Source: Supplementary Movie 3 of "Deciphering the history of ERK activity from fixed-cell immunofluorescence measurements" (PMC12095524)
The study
The authors film ERK kinase activity in living cultured cells with a FRET biosensor, fix the same cells at once, stain them in repeated antibody rounds, and use models to relate each cell's ERK record to its protein levels.

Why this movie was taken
It shows the raw data for one cancer line, A549 (human lung adenocarcinoma, KRAS G12S mutant; spelled A459 in the supplement legend), stably expressing the biosensor EKAR3.1. Single panel, one field, in two parts. Live part: gray/light orange means low ERK activity, dark orange/red means high; the biosensor also serves as the nuclear marker. EGF (0.1 ng/ml) is added at 3 h. Images were taken every 6 min; the printed clock is hr:min and starts at 00:00. Fixed part: immunofluorescence of the same field, with the target named top left (for example DUSP6, grayscale); these frames are different stains, not later time points. Widefield 20x; scale bar 100 µm.

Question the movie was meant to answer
How does ERK activity behave over time in individual A549 cells before and after EGF, and how are the stained proteins distributed in the same cells afterwards?

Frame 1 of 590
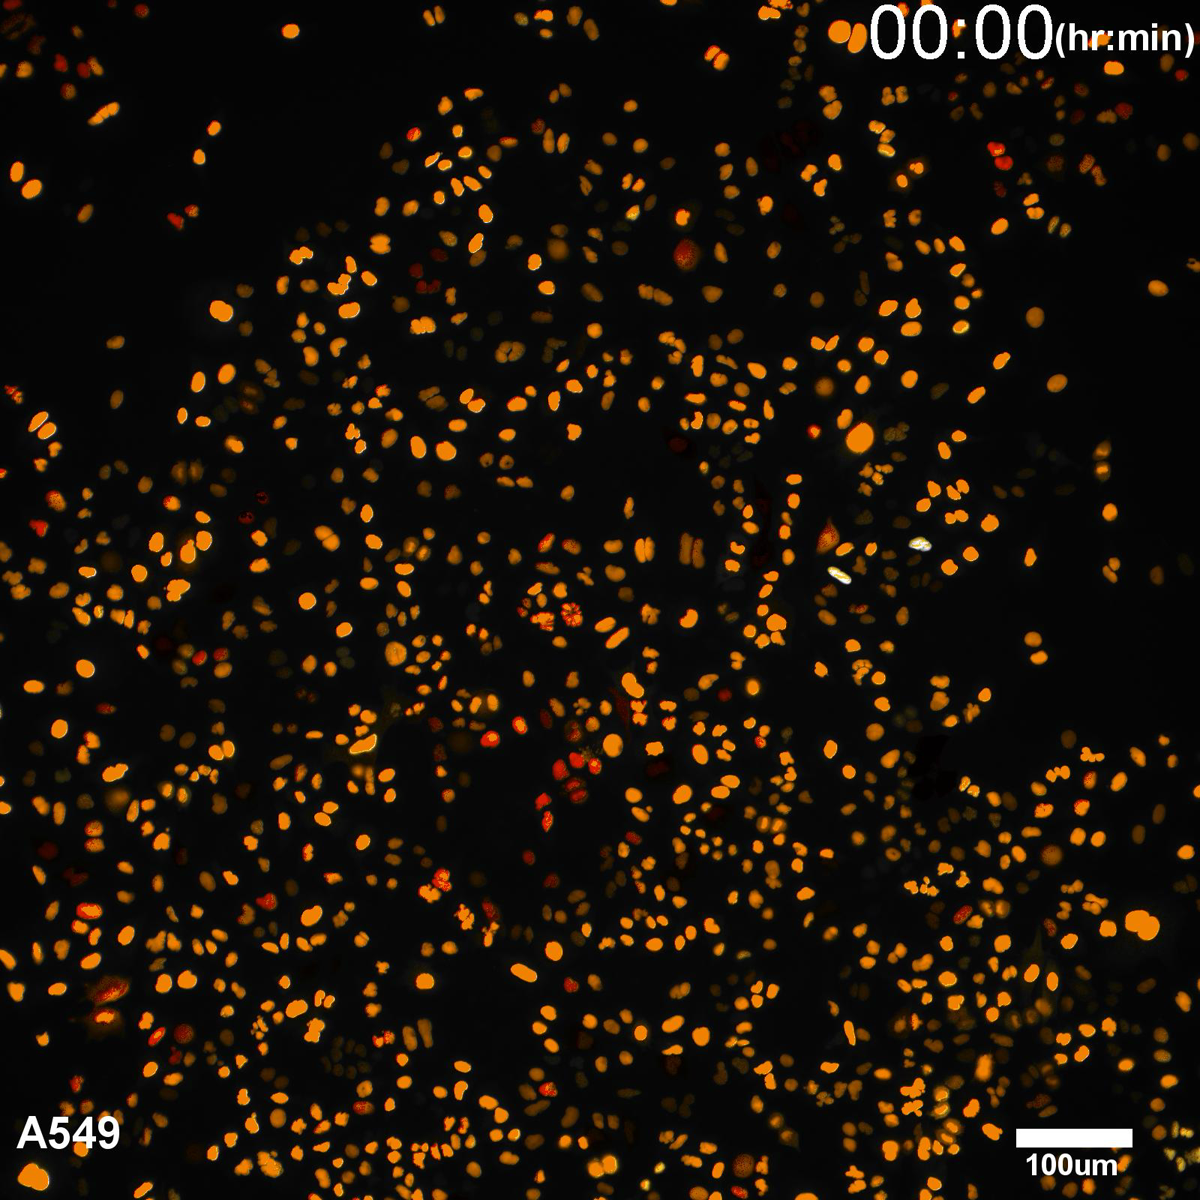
These A549 lung adenocarcinoma cells carry their ERK reporter, EKAR3.1, in the nucleus, so each nucleus marks one cell and reports its kinase state. ERK phosphorylates the sensor's substrate peptide, a phospho-binding domain folds onto it and FRET changes. Phosphatases reverse this, so the reading reflects the balance of the two. Normally EGF receptor recruits SOS to load RAS with GTP, driving RAF, MEK and ERK, while induced brakes such as DUSP6 pull ERK back down. KRAS G12S resists GAP-stimulated GTP hydrolysis, so these cells may have ERK input without ligand. The low EGF dose, due at 3 h, tests how much receptor control remains, and later staining will show which proteins each cell contains.

At 00:00, before EGF, ERK activity is low to moderate in most cells despite the shared mutation, which suggests that feedback or limited upstream input restrains the pathway. A minority read much higher, some in small groups of neighbours. These could be sister cells sharing an inherited state, or cells responding to locally shed EGFR ligands; one time point cannot separate these. Nuclear brightness also varies widely, probably from unequal sensor expression, and ratios in the faintest or most extreme nuclei are less trustworthy. Whether the high cells are pulsing or steadily active is still unknown.

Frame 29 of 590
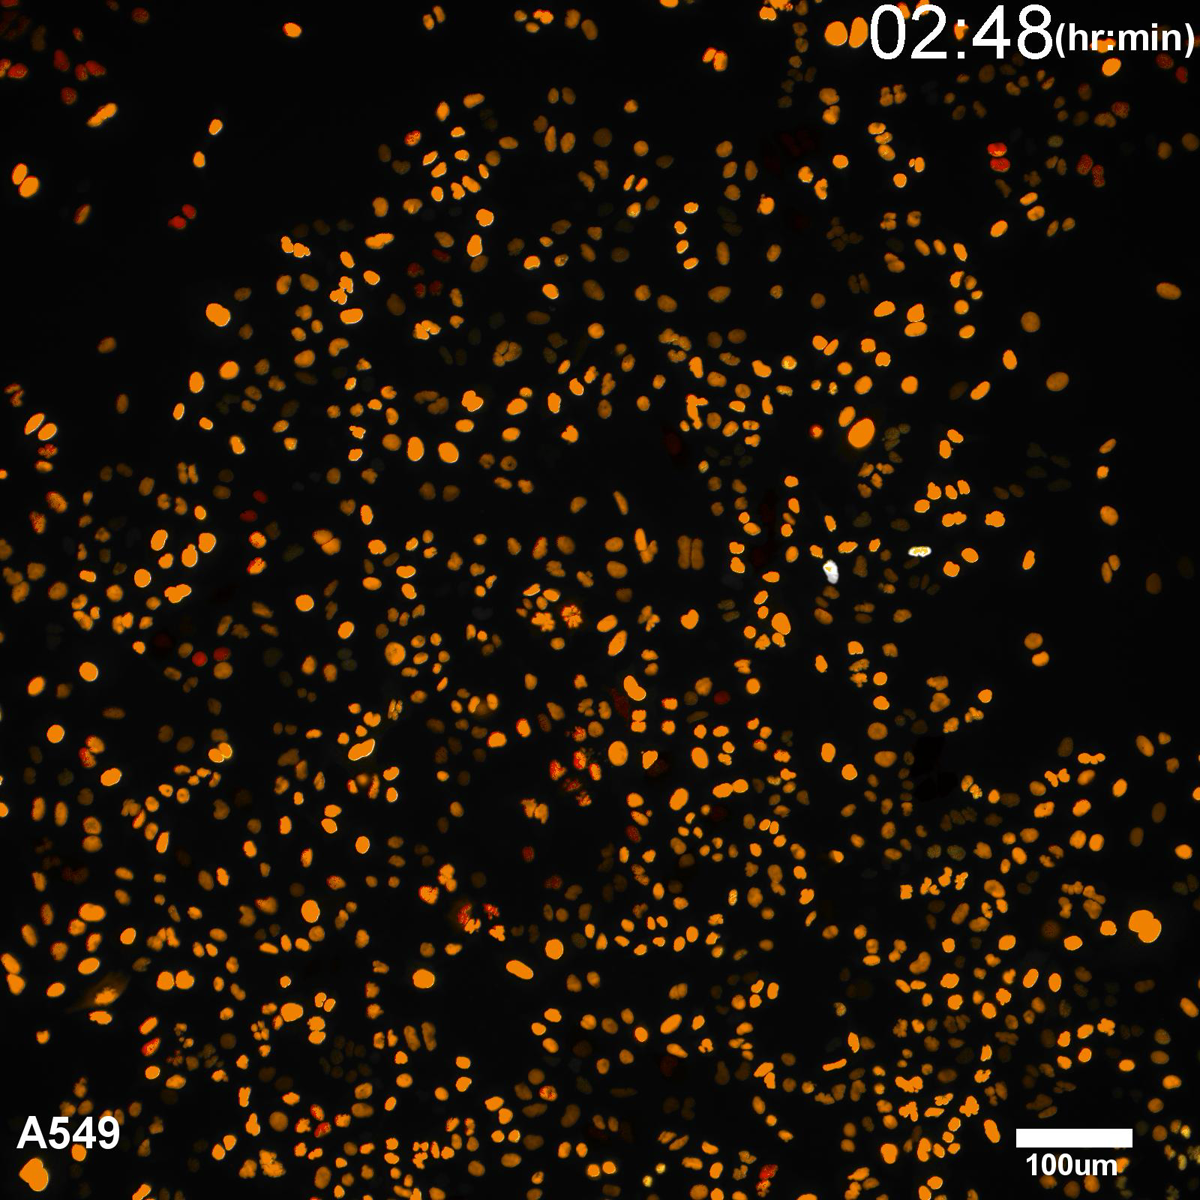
Before EGF, these A549 cells hold mostly low to moderate ERK activity, while a small minority moves in and out of a high state. About 6% of readable nuclei begin high, 2% are high near 01:00 and 3% at 02:48; the losses include cells at the left and lower edges. Losing the signal this fast requires ERK input to drop while phosphatases strip the sensor, so mutant KRAS is not locking these cells into maximal output. Handling at the start of filming could have caused part of this early decline. The central high group fades and partly recovers, whereas pairs near the upper edges stay high throughout, so the minority includes both fluctuating and sustained cells. Paired persistence fits sister cells sharing a state, but does not exclude local ligand.

Two large, diffuse high cells at the start are dividing. They round up, fall to a low reading by 00:24, split by 00:30 and refill two daughter nuclei with sensor within the next half hour. EKAR sensors carry a CDC25C-derived substrate [PMC3926607], so CDK1 may phosphorylate it in mitosis, and the fall would then mark mitotic exit rather than lost ERK activity. At least two more cells divide before EGF, so division is present but sparse.

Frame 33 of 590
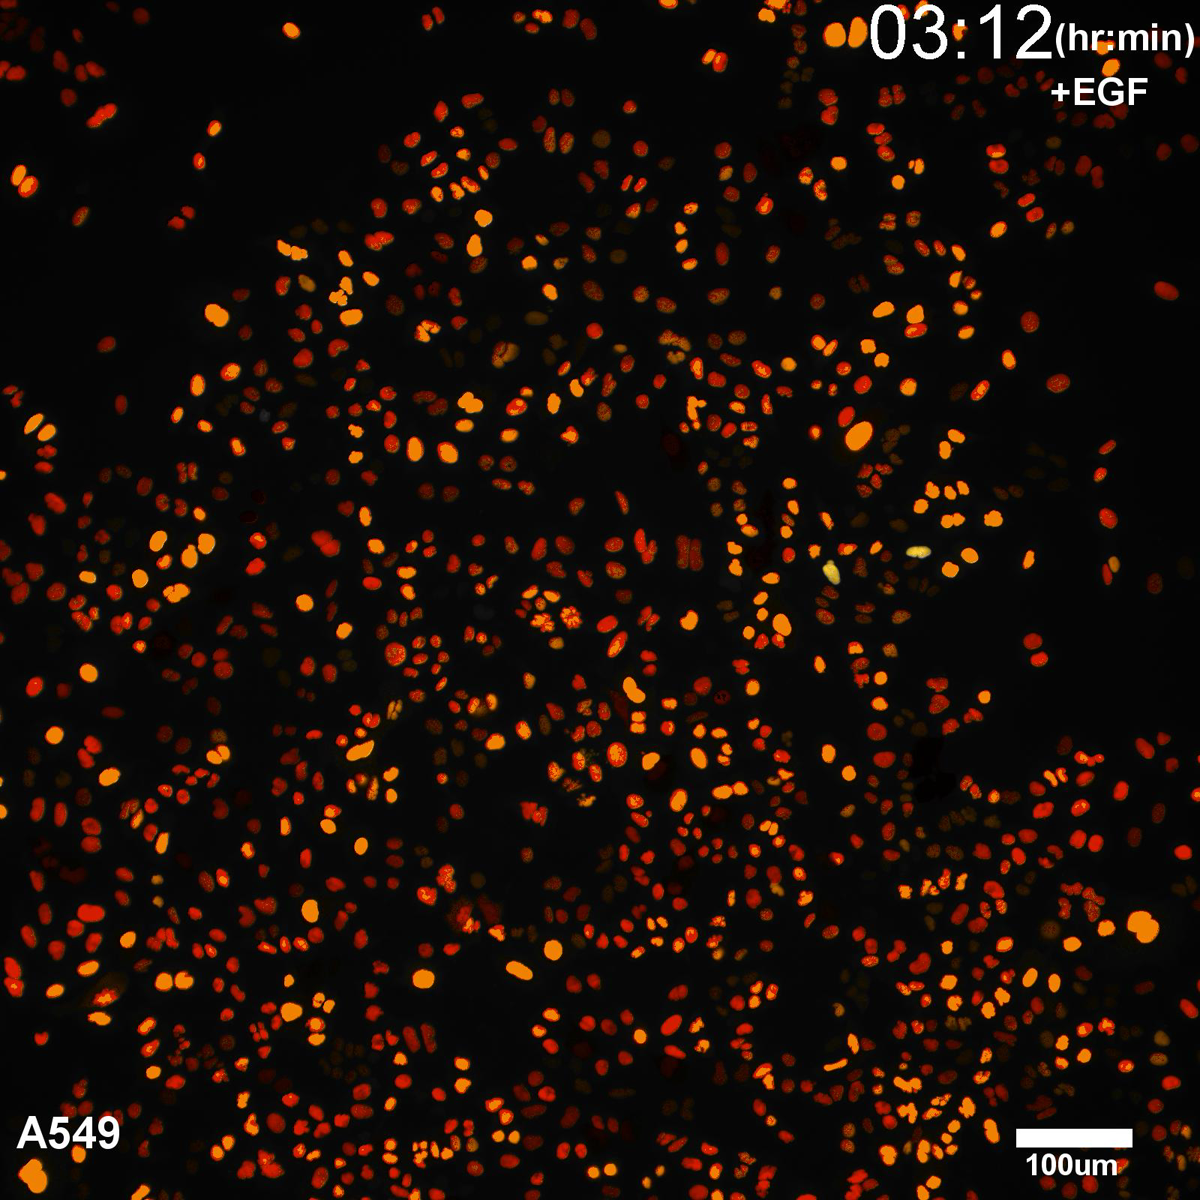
EGF switches ERK on in most of these A549 cells within about 6 min: the population is still near baseline at 03:00, mostly high by 03:06, and changes little more by 03:12. Cells across the whole field rise together, in crowded regions and sparse margins alike, which fits soluble ligand reaching everyone rather than a cell-to-cell relay. Since 0.1 ng/ml probably occupies few receptors, the RAS-RAF-MEK cascade must amplify strongly. Mutant KRAS therefore left much ERK capacity unused; EGFR probably recruits SOS to load wild-type RAS, and further load KRAS G12S, which can still cycle.

The response is uneven. Many of the brightest nuclei, including a cluster right of centre, still read low, but some show high signal only at their edges, so display saturation may hide a response there. Some dim nuclei also lag, perhaps from less receptor or stronger phosphatase activity. Newly transcribed DUSP6 can hardly restrain ERK this early; whether activity holds or adapts is the next question.

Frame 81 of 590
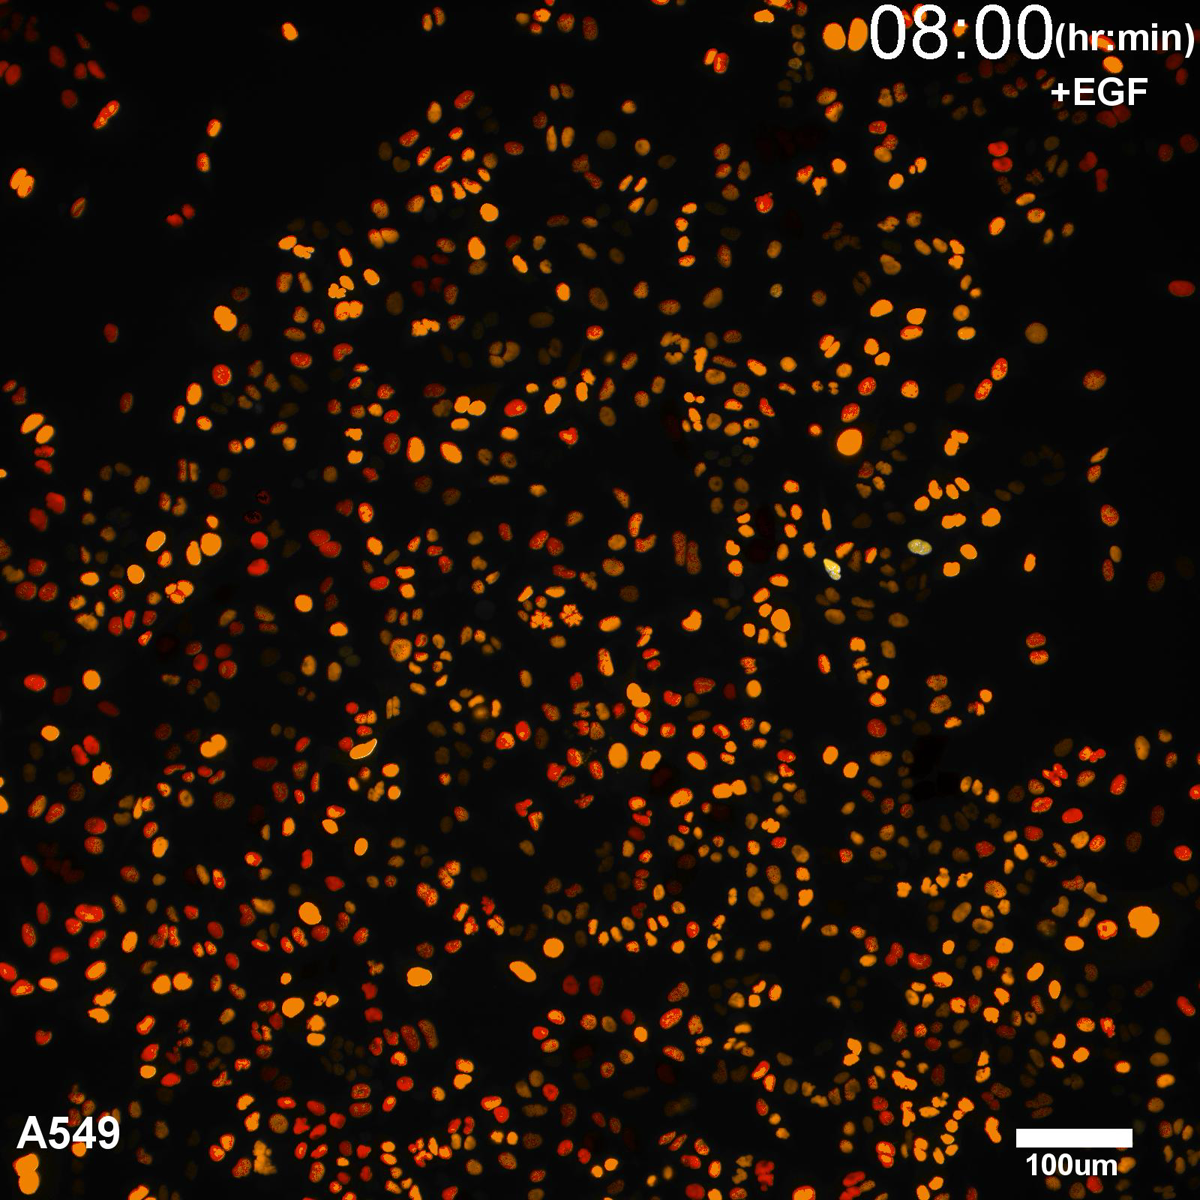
Over nearly five hours, many of these A549 cells adapt to EGF and ERK drifts back toward its pre-EGF level. The share of readable nuclei in a high state falls from about 73% at 03:30 to 53% by 04:54, 42% by 06:30 and 36% by 08:00, so the first loss begins within an hour and the rest is slow. Compared with the 6 min rise, this suggests restraint that builds up: probably induced DUSPs and Sprouty, plus receptor internalisation and consumption of the scarce ligand. KRAS G12S alone does not sustain the EGF-induced output.

Shutdown is uneven. By 08:00 only about a quarter to a third of cells in the centre, upper middle and right remain high, against two thirds toward the lower left, arguing against a uniform sensor drift. The pair beside the open gap weakens without returning to baseline. Crowded cells could deplete EGF locally, but some isolated cells on the right also fall and some crowded ones remain high, so density is not the whole explanation; differences in receptor or feedback levels probably contribute. The decline is not smooth in every cell: about a third show a passing rise or partial rebound lasting roughly half an hour to an hour, so slow fluctuation sits on top of adaptation.

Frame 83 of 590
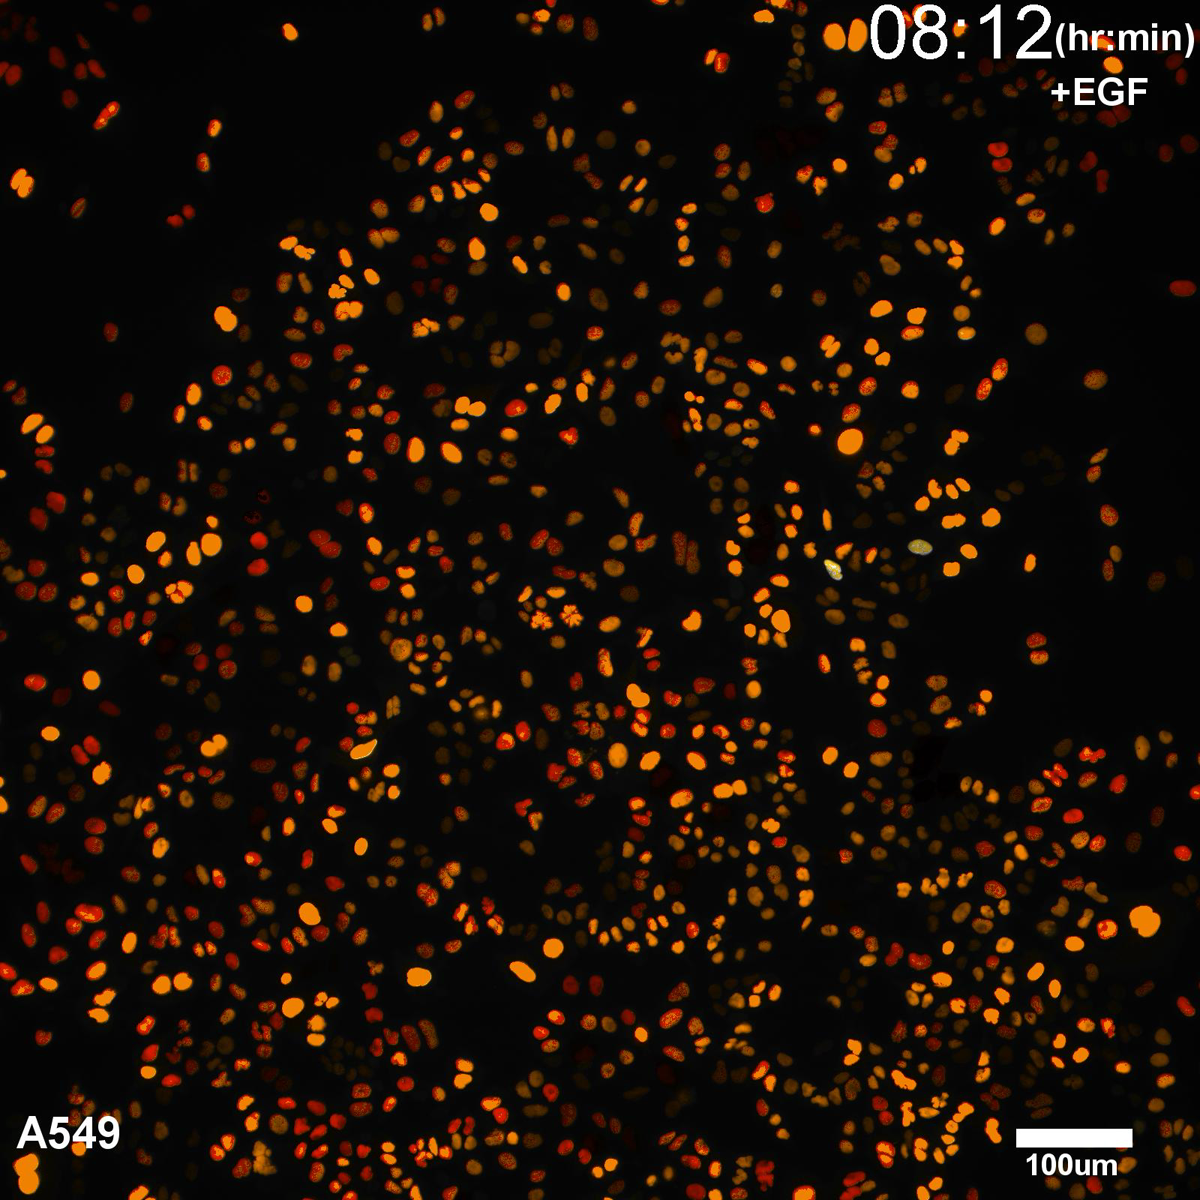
The A549 population has settled into a near-steady mosaic of ERK states, with no clear coordinated change between 08:00 and 08:12. The same cells stay high, including many toward the lower left and the pair beside the open gap, while their low neighbours stay low. EKAR3.1 reported the EGF rise within one 6 min interval, so a new burst of similar strength should have shown here. The steadiness suggests that kinase input and phosphatase removal are roughly balanced in each cell, at different set points. Those set points probably reflect differences in receptor number, feedback proteins such as DUSP6, or mutant KRAS output.

This weakens the idea that most high cells are in very brief pulses, though 12 min cannot exclude slower ones. A slight dimming affects high and low nuclei alike, so it is more likely an imaging effect than further ERK shutdown.

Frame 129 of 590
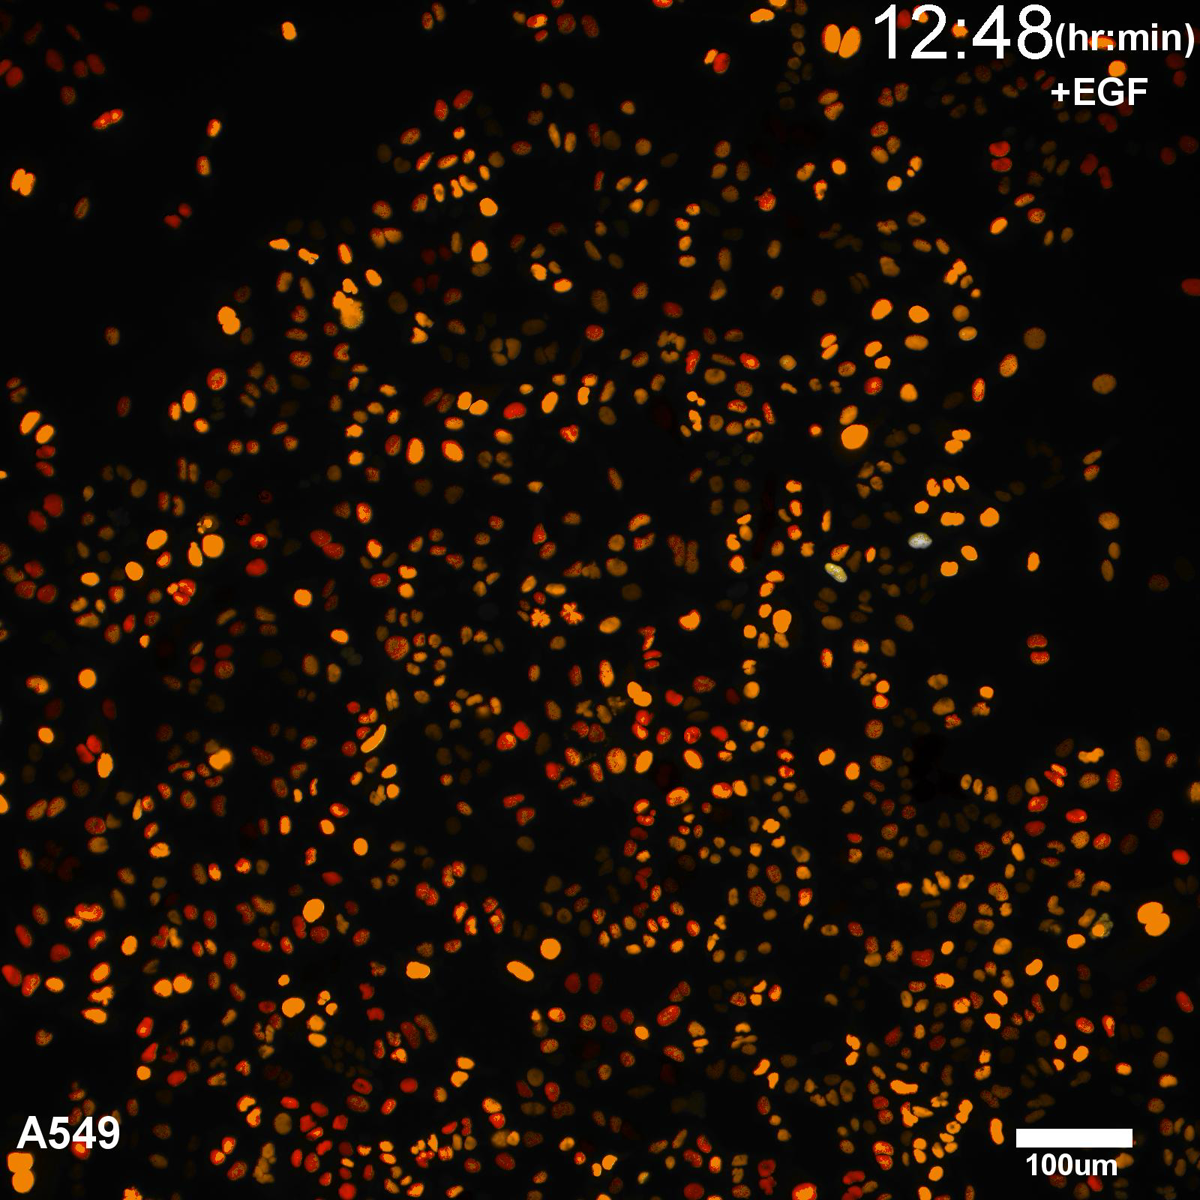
The A549 mosaic of ERK states holds in its proportions for another 4.6 h, but individual cells exchange places within it. About a third of readable nuclei are high at both ends; of those high at 08:00, roughly three quarters are high at 12:48, while a similar number of other cells move up as down. The pair beside the open gap stays well above its pre-EGF level, as do many cells toward the bottom. This fits lasting differences in receptor, phosphatase or mutant KRAS output, yet nearly a third of cells also show a transient rise, commonly 30 to 60 min long. With no shared timing, these look like local changes in input or feedback, not a second response to EGF.

Two cells die. In the upper left, one has rounded up with a halo by 09:42 and becomes a large diffuse body by 12:48. Left of centre, a compact bright cell acquires a halo by about 11:18 and breaks into fragments by 12:48. Rounding followed by fragmentation fits apoptosis; the swollen, diffuse end of the first suggests its membrane later failed. The two pale cells right of centre remain alive to signalling: their paleness dropped when EGF came and has only partly returned, so an unusual sensor balance is more likely than failing cells.

